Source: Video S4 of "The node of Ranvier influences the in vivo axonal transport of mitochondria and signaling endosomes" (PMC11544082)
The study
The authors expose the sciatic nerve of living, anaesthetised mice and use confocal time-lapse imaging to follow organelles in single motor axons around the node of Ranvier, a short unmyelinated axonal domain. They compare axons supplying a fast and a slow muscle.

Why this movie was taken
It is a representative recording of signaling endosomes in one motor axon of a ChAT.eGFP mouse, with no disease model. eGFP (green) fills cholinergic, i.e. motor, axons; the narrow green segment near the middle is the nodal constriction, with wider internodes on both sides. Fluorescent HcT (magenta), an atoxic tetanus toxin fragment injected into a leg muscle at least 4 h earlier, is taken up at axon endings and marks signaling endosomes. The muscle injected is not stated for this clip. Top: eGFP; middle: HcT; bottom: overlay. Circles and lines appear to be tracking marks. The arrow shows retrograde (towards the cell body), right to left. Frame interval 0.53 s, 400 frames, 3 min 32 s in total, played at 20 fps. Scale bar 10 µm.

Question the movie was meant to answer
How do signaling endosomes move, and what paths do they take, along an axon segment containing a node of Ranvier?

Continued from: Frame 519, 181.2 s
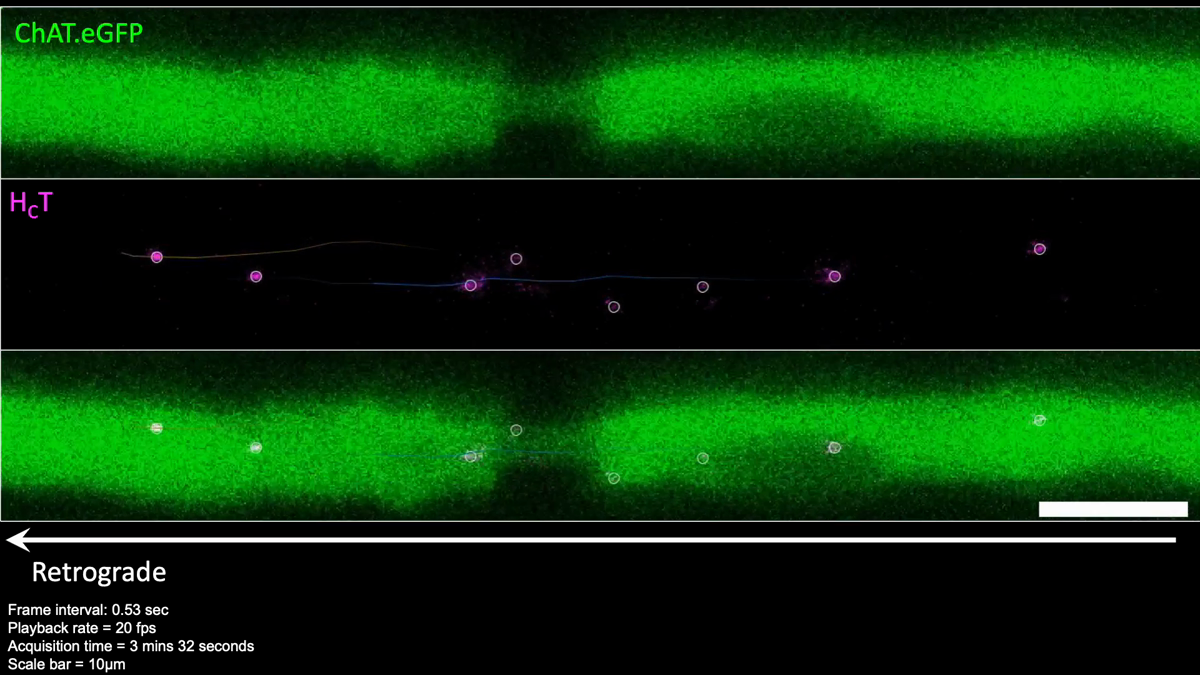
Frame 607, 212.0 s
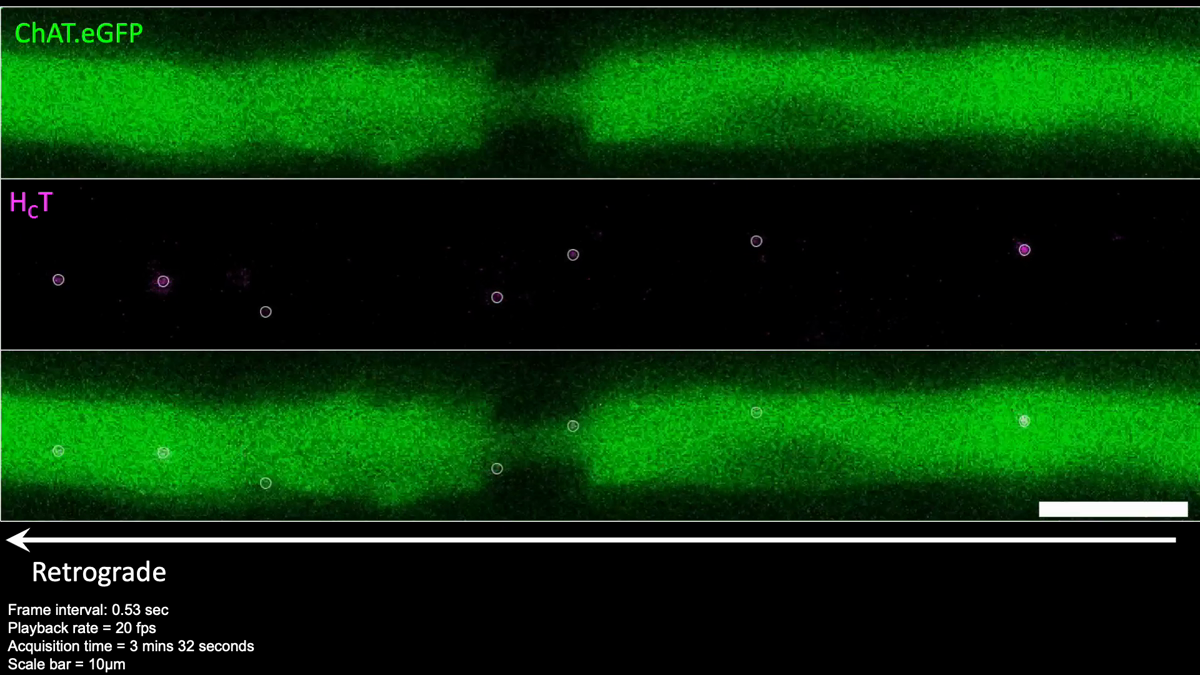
The motor axon ends the recording as it began, running some signaling endosomes past others that stay put. The carrier that crossed the node at full speed halted for about 5 s just 4–5 µm beyond it, then ran on at about 3 µm/s, so stops also follow free passage. The next bright carrier paused about 2 s before the neck and again within it, taking about 5 s to cross. It crept at about 0.9 µm/s until 207 s, then sped up to about 2.5 µm/s. It came from the node side, briefly overlapped the long-parked spot and now pulls away, so it passed that spot rather than budding from it, although brief contact is possible. Farther ahead, a dimmer carrier runs at about 2 µm/s.

The parked spot is still about 16–17 µm past the node, and the far-distal one holds its distance once the axon's slow shift is allowed for. Persistence at fixed sites further favours tethered compartments.

Along one edge of the neck, an endosome held near mid-constriction for about 12 s while the bright carrier went by, and one now sits at the soma-side shoulder, moving less than 0.5 µm in almost 3 s. Nodal holding therefore stays selective. The fading of several carriers at the end probably reflects focus.

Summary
The motor axon carries HcT-positive signaling endosomes from its muscle terminals toward the cell body, probably by dynein on microtubules. Each carrier runs, pauses or briefly backs up independently. At 0–2.8 s one ran at about 1.3–2.6 µm/s while its neighbour stayed parked. A convoy then crossed the distal internode with repeated stops, bunched at the node at 30–39 s, and left at about 2 µm/s. From about 62 s to about 96–101 s the distal half of the neck held a carrier that wandered back and forth while others crossed beside it.

The node did not hold every carrier. At 109.1 s one left in a fast burst. The carrier stalled at 146.2 s slipped back about 2.5 µm, waited about 10 s and crossed at about 162–166 s. Another crossed without stopping at about 2.2 µm/s (181.2 s). The internodes also mixed runners with parked spots through 212.0 s. The node therefore acts as a narrow, selectively slowing passage rather than a barrier. Convergence onto fewer tracks and changing motor engagement are possible causes, but microtubules and motors were not labelled.

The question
The movie answers this partly. Endosomes move mainly retrogradely, in runs of about 1–2.5 µm/s broken by pauses of seconds and several short reversals of about 0.5–4 µm (73.5, 147–151 s). They use several lanes in the internodes and at least two in the neck, and can pass neighbours. Paths funnel inward at the constriction (146.2 s), but an aligned carrier can go nearly straight through (181.2 s). Three bright carriers followed all the way averaged about 1.2–2.3 µm/s over the 17 µm before the neck, 0.3, 1.3 and 2.1 µm/s within it, and 1.3–1.6 µm/s over the 17 µm after it. The axon shifts about 4–5 µm somaward, which these rates allow for. Three carriers cannot establish an average nodal slowing. That needs complete tracks from many axons, and focus changes interrupt some here.

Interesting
1. HcT persists about 16–17 µm past the node throughout, though dimmed at about 22–49 s. A second spot sits about 30 µm distal to the constriction from about 130 s. That one ran in from the muscle side and then stopped for over 80 s, so a mobile carrier can become a parked one. These could be tethered endosomes, perhaps maturing toward lysosomes. Confidence is high for the distal arrest and moderate for the soma-side spot, which could have been replaced while dim. Co-label with LAMP1 or Rab7, and bleach each site to test for replacement.

2. Several carriers stall where the distal internode meets the neck (73.5, 109.1, 137–141, 151–162, 181.2 s), and a faint HcT site stays there from about 22 s to beyond 109 s. In another axon of the same study, with labelled mitochondria, HcT also stays concentrated at this shoulder. This could be a queue where microtubules converge, or local motor regulation. Confidence is moderate, because carriers also stall inside the neck, on its soma side and in the internodes. Compare dwell times at both shoulders across many axons, then reconstruct microtubules by serial electron microscopy.

3. A persistent eGFP-poor indentation occupies one edge of the distal internode, and one carrier shifts sideways beside it (146.2 s). A diffuse, flickering signal in the HcT channel lies at or just outside the axon's edge there. A myelin fold or a neighbouring cell may press in, with autofluorescence a possible source of that signal. Confidence is high that the indentation persists but low on its identity. Label myelin, Schwann cells and nuclei, take z-stacks, and map many tracks around it.

